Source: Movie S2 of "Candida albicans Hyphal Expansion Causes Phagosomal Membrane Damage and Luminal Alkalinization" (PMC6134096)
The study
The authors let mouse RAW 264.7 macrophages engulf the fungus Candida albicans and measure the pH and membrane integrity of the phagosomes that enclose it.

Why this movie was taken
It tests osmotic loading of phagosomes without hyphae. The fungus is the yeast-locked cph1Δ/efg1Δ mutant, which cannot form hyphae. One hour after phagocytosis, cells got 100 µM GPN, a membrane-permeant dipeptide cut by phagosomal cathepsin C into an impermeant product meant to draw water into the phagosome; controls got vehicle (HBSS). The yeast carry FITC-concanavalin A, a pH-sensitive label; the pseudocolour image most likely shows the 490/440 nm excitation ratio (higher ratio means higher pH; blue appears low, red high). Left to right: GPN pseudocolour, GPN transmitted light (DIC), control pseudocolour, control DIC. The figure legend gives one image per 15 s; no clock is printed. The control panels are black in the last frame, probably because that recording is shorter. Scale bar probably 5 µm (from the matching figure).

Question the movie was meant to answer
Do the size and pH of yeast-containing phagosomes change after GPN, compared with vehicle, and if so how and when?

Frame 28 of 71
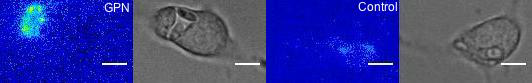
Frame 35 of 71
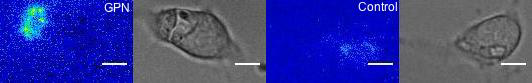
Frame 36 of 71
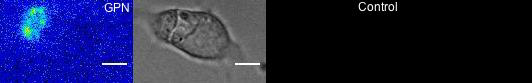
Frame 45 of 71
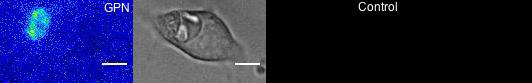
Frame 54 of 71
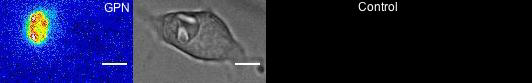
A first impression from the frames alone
The compartment swells while the yeast's surroundings are acidic, peaks at the second pH jump, then goes slack. Frames: the far wall moves into the cell body and changes from angular to a smooth arc by frames 43-47. FITC stays low until frame 47 and jumps by frame 48. The wall then draws back and is angular again by frame 63. Knowledge: trapped osmolytes draw in water, and an overstretched membrane can breach. Inference: this looks like fill, breach and deflate, with a sealed membrane and active proton pumping allowing the filling. pH and size are thus ordered in time rather than rising together.

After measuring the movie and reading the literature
Pocket beside yeast rounds up, then sags
In the one drug-treated macrophage filmed, a clear pocket beside the swallowed yeast bulged into a smooth dome while the yeast's surroundings read acidic; they turned alkaline in a single step while the pocket was near its largest, and about a minute later it began to shrink, though whether a membrane actually broke was not tested.

The main limits come first. This is one pocket in one cell. No membrane marker, lumen dye, calibrated ratio or z-stack exists for it, so rupture and even the pocket's continuity with the phagosome are untested.

The authors loaded yeast-containing phagosomes with GPN to show that distension alone makes them leak, and report that they 'expanded rapidly and alkalinized within 20 min'. The first reader saw an order in Movie S2: swelling while acidic, a pH jump at full size, then slackening.

The pH steps are clear. FITC stayed low in frames 27-47, doubled in one frame at 48, and stayed high. Focus steps at frames 22 and 38 did not change it. The pocket's wall bowed into the cell body (kymographs) and became an almost perfect arc by frame 49, when sector area reached 131 px² from about 45 at frame 31. I then changed the anchor and the tracking direction. With image or cell-drift anchors, all six runs peak at frames 48-49. Anchored on the yeast, the wall-to-yeast distance grew only about 8% before falling about 28%, and one of two area runs peaked at frame 33. Deflation is therefore solid; the amount of late swelling is not. Maximum size is a plateau, about frames 44-51, and retreat starts roughly a minute after the jump. It is uneven, with a small rebound at frames 58-60.

I favour osmotic filling, leak and slackening, at about 50%. Against it, the first pH rise, at frame 5, had no visible swelling, so only one of the two rises fits. FITC sits on the yeast and its contour stops at the line before the pocket, so a neighbouring vacuole is possible. Tilt or movement could supply part of the size change; the single control cell also shows pale bodies coming and going with focus. GPN is reported to raise lysosomal pH without rupture, which might explain the early rise better than the abrupt late one.

Abrupt jumps do not need GPN: both Movie S4 cells show them, and the paper reads them as tears before irreversible breaks. Fig 5 shows a different GPN cell with no size trace, and Movie S3 has no pH channel. Neither movie can repeat the sequence.

Expansion then leak is the paper's own claim, and swelling before vacuole rupture is known in malaria egress. What remains new is the ordering and the deflation, in one cell: a new case of a known kind, worth testing with a membrane marker and z-stacks.

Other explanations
1. About 20%: neighbouring vacuole or swollen lysosome, with the phagosome's pH change coincident. For: separate FITC contour and dividing line; abrupt flashes occur without GPN. Against: end of plateau follows the jump within about a minute, but n=1.
2. About 20%: yeast/pocket movement, tilt or height change at constant volume. For: anchor-dependent swelling, focus steps at f22, f38, f63, tilting refractile bodies; the 1 control cell also shows pale bodies appearing and vanishing. Against: smooth wall motion between the focus steps, circularity peaking with area, deflation in all anchors.
3. About 10%: proton leak or GPN weak-base action without rupture, shrinking by ion loss. For: PMC6382017 reports GPN raises lysosomal pH without cathepsin C or rupture. Against: an abrupt late step at f48 is not the expected early sustained rise; it suits f5 better, but the time of GPN addition relative to frame 1 is unknown.
Exposure/display artefact of the FITC step: unlikely (background 10-14 throughout) but not excluded, because background is near the floor and the halo scales too.

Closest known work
Nearest, opened: PMC6134096 (source): expansion then leak, transient then lasting pH rise. Left as new: the order of size and pH within one phagosome, and deflation after the jump, from 1 cell.
PMC7713255 (opened): hyphal stretch, Ca2+ release and lysosome insertion preserve the phagosome; no osmotic deflation in the passages read.
PMC6382017 (opened): GPN raises lysosomal pH without rupture or cathepsin C; lysosomes, not phagosomes.
PMC5824807 (opened): malaria gametocyte egress, swelling precedes vacuole-membrane rupture; different compartment.
PMC9203271 (opened): macropinosome shrinkage by ion efflux, a non-rupture route.
PMC6023832 (opened): rupture of endocytic vacuoles in pancreatic cells; no paired size/pH sequence in passages read.
PMC11731718 (search abstract only): vacuole rounding-up then disruption.

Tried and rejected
Septum-to-wall width: did not peak at the jump, but tracker jumped to refractile bodies. Rows 22 and 25: followed the bright body. Yeast-anchored sector area: one of two runs peaks at f33, so it does not confirm growth after f31. Exposure test by cell-body autofluorescence: uninformative, body 12.4 against background 11.9. Focus as cause of FITC steps: rejected. Control (1 cell, 35 frames): FITC index 20-29 with a brief 29.0 at f8 and no lasting step; no smooth dome, but pale bodies vary with focus, so it is a weak negative that ends before f48. First script failed on an import.

